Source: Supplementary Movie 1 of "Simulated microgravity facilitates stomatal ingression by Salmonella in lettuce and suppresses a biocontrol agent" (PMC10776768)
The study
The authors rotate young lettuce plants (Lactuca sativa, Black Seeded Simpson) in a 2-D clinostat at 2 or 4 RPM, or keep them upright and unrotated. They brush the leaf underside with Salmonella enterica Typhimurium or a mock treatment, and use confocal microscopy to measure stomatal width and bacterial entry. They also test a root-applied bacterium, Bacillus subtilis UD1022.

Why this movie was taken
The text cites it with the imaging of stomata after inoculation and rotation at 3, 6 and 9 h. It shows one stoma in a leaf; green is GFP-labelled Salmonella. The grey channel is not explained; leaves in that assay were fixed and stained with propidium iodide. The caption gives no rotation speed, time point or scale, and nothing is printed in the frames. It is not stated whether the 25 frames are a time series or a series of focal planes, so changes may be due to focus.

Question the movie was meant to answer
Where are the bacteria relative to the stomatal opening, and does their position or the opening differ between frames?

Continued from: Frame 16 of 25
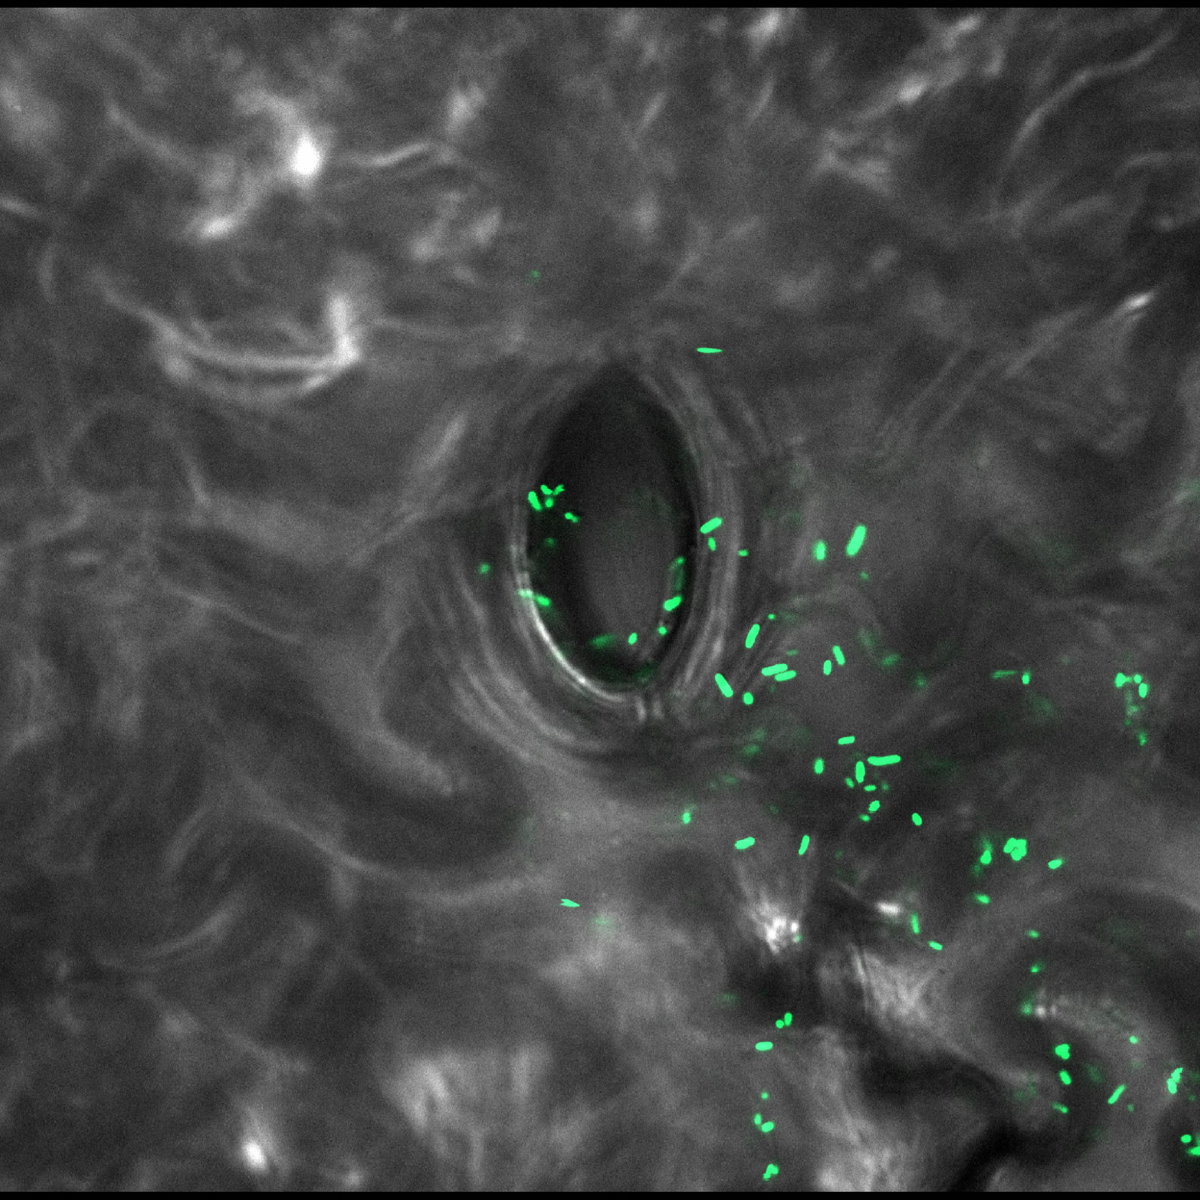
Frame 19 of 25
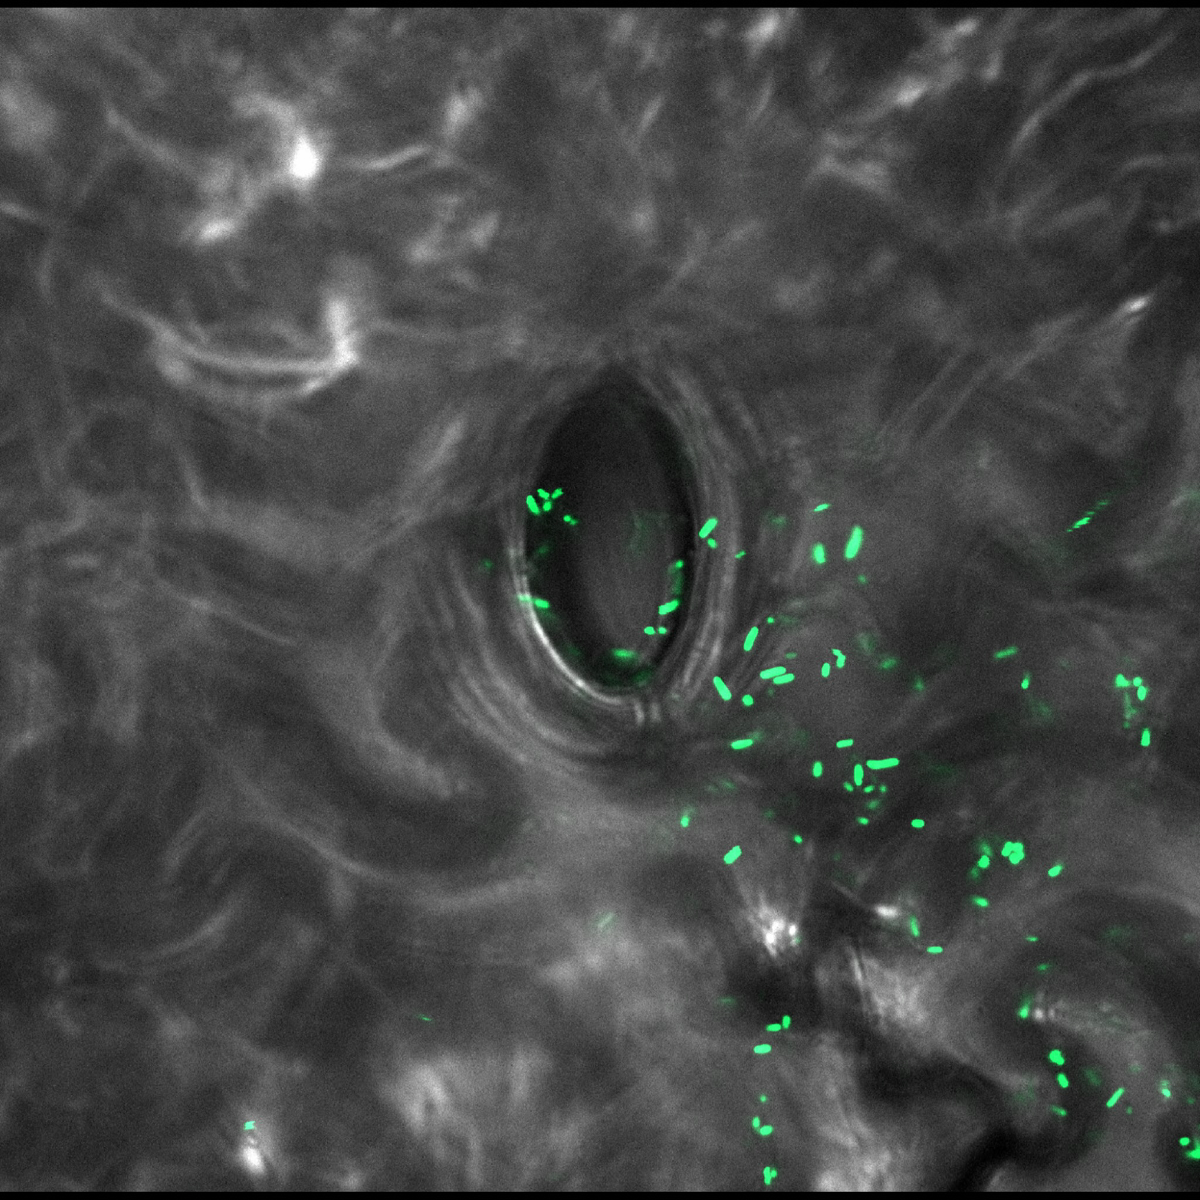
Reversible attachment remains a good description of these Salmonella, but some apparent arrivals and losses now look like held cells tilting in and out of focus. In the cluster below the stoma, the sharp rod I suggested was newly attached fades back to a faint spot in the same place. Just outside the guard cell, a rod is sharp again in the latest frame at the spot where one blurred away earlier. The blurred cell beyond the pore's lower end also stays at its spot and changes angle.

Of the two pivoters, one tilts while the other shrinks to a dot, probably standing on end. A rod near the guard cell, whose outer end had already swung aside in frame 15, looks hooked for two frames, probably because its free end moved during the scan while the other end was held. A stepped streak on the epidermis beyond it suggests a swimmer.

Inside the pore, a rod on the wall shrinks to a compact spot for one frame and then lies flat, probably by tipping. The two small wall cells draw together again and a blurred neighbour shifts slightly. These back-and-forth moves are not progress inward, and the guard cells keep the opening unchanged.

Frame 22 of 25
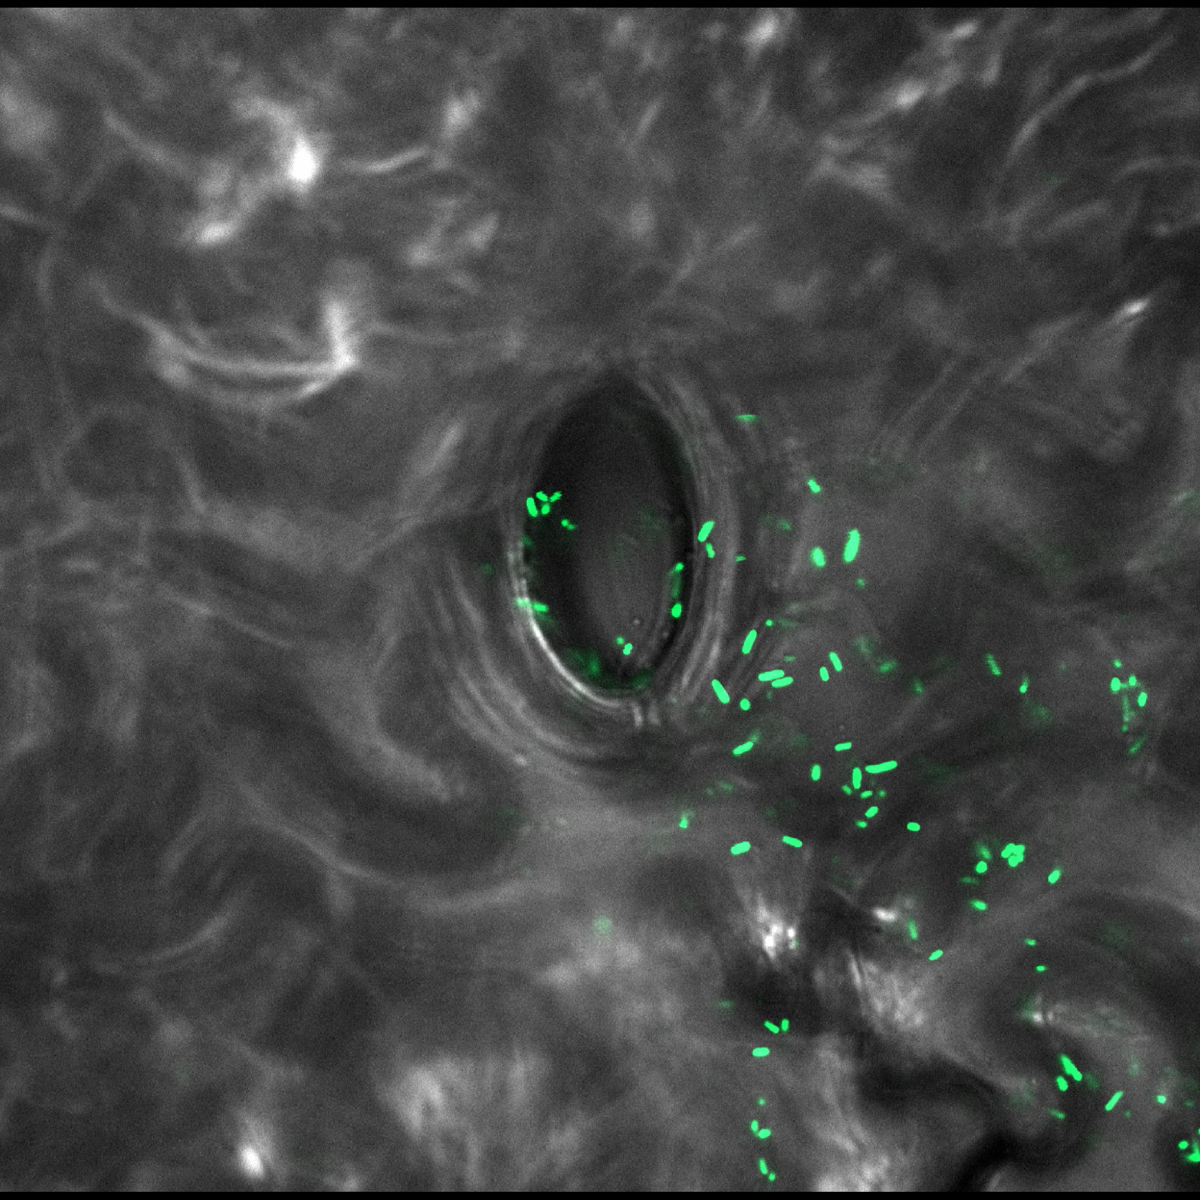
Attachment leaves many Salmonella free to turn, inside the pore as well as outside. The rod on the pore wall beside the small pair shrinks to a compact spot again, probably by tipping toward or away from the surface. The small pair itself appears to shift by about a body length toward the pore's lower end. Its blurred neighbour changes too, so I cannot be certain these are the same two cells, and a shift along the pore does not show entry into the leaf.

Outside, the pivoter that stood on end lies down and holds one angle for three frames, while its partner keeps swinging. The hooked rod is straight again at its spot, supporting movement during the scan. The rod just outside the guard cell blurs out and then reappears in place, which favours tilting over detachment. Two rods appear near the upper guard cell, each close to where bacteria showed briefly before (frames 18 and 19), so they could be loosely held or returning cells as well as fresh arrivals. The guard cells keep the opening unchanged.

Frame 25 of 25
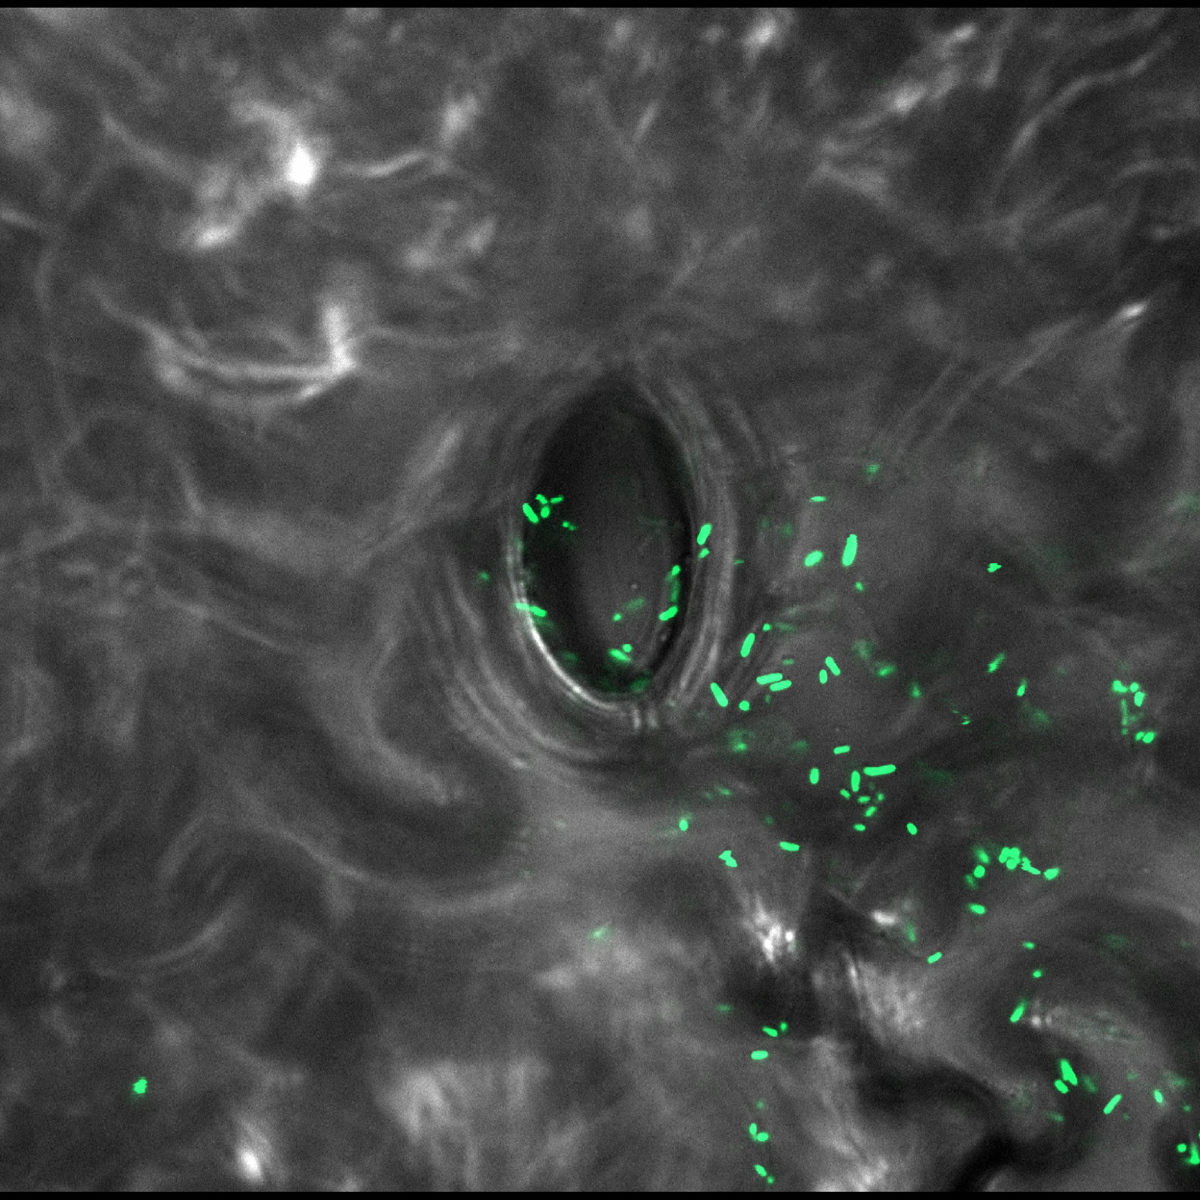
Salmonella end the movie still divided between held and freely moving cells. Of the two rods seen near the upper guard cell, the nearer is gone by the next frame, as expected of a swimmer, while the other stays within about a body length and turns flat, as if loosely held. Brief dashes keep changing place across the stoma and beyond it. Both pivoters still turn: one leaves a jagged trace, probably from moving during the scan. The rod that looked hooked swings to a new angle about its held end and back. A jagged trace now bridges the rosette-like clump and a neighbour. Just outside the guard cell, a rod blurs and does not sharpen again, so it tilted or let go. Some fixed cells have faded smoothly since the start while others brightened, so the focal plane is probably creeping relative to the leaf, and extra cells in view need not be arrivals.

Inside the pore, the compact wall rod lies flat again, supporting tipping. A short rod and separate spots now occupy the area around the small pair, but I cannot tell arrivals from cells changing depth or separating. The guard cells never visibly narrow the opening, so bacteria occupy an open pore, but entry into the leaf and any rotation effect remain untested here.

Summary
Guard cells set stomatal width by changing turgor, and can close the pore when the plant detects bacteria. In lettuce, earlier work found that Listeria on the leaf closes stomata, whereas S. Typhimurium leaves them open (PMC7147383). Here the guard cells hold one lettuce stoma open, about six rod lengths wide, from frame 1 to frame 25. No clock is given, so times are frame numbers only.

GFP-labelled Salmonella lie mostly on the epidermis to one side, with others along both pore walls. From frame 2, some cells change independently while their neighbours stay still, which favours a time series over a depth series. The field also drifts slowly, and some fixed cells fade smoothly while others brighten, so the focal plane probably creeps too. Many cells hold position. At least six turn about one spot (frames 1–25), probably held near one end. Others appear and vanish; the evenly spaced zigzag in frame 4 and the stepped streak in frame 19 suggest swimmers, though flow or diffusion could move some cells. Inside the pore, the clump stays on its wall throughout, while cells near the lower end rearrange, most clearly in frames 13–25.

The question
The movie answers this partly. Salmonella occupy the epidermis, mainly on one side; the guard cell there, with a faint cell on the opposite one (clearest in frames 15–21); and the pore outline, mostly near its walls. Frames 1, 13 and 25 show the main pattern. Individual positions do differ: free cells come and go (frames 7, 19), pivoting cells turn in place, and spots near the lower pore end regroup (frames 13, 19, 25). The opening changes by less than 1% of its width between frames 1 and 25. More GFP-labelled cells are in view at the end, but the creeping focus means this is not evidence of net arrival. Because depth is unknown, cells within the outline may sit on the outer ledge or deeper, so entry into the leaf is not shown. With no stated treatment or control, and an open pore expected with Salmonella even without rotation, the movie cannot test an effect of rotation.

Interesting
Some rods outside the pore turn without leaving their spots (frames 1–25), out of step with each other. Of the two clearest, below the stoma, one points in all directions about its held end, while the other keeps to the sector between two favoured directions, as if hinged or obstructed. One pole may be held by a flagellum, fimbria or patch of matrix; flagella do contribute to S. Typhimurium adhesion to lettuce (PMC9927257). I am fairly sure of the pivoting, but unsure whether motors or Brownian motion drive it. Fast imaging of non-motile and fimbrial mutants, and killed cells, would test this.

Inside the pore, Salmonella persist near the walls while the centre stays nearly empty. Adhesion to guard-cell cuticle could retain bacteria before entry, although centre cells may simply lie out of focus. I am moderately sure of the pattern. Depth stacks over time with a cuticle stain could locate the cells.

On the epidermis, bacteria are dense on one side of the stoma and sparse on the other throughout. Passing cells do reach the sparse side, where almost none stay, and the pore's clump sits on the wall of that side, so failure to reach it cannot be the whole reason. Brushing, a local water film, surface relief or attraction to leaf exudate could contribute. The pattern is clear, but it is one stoma. Mapping many stomata with motile, chemotaxis-deficient and inert-bead inocula would separate these causes.

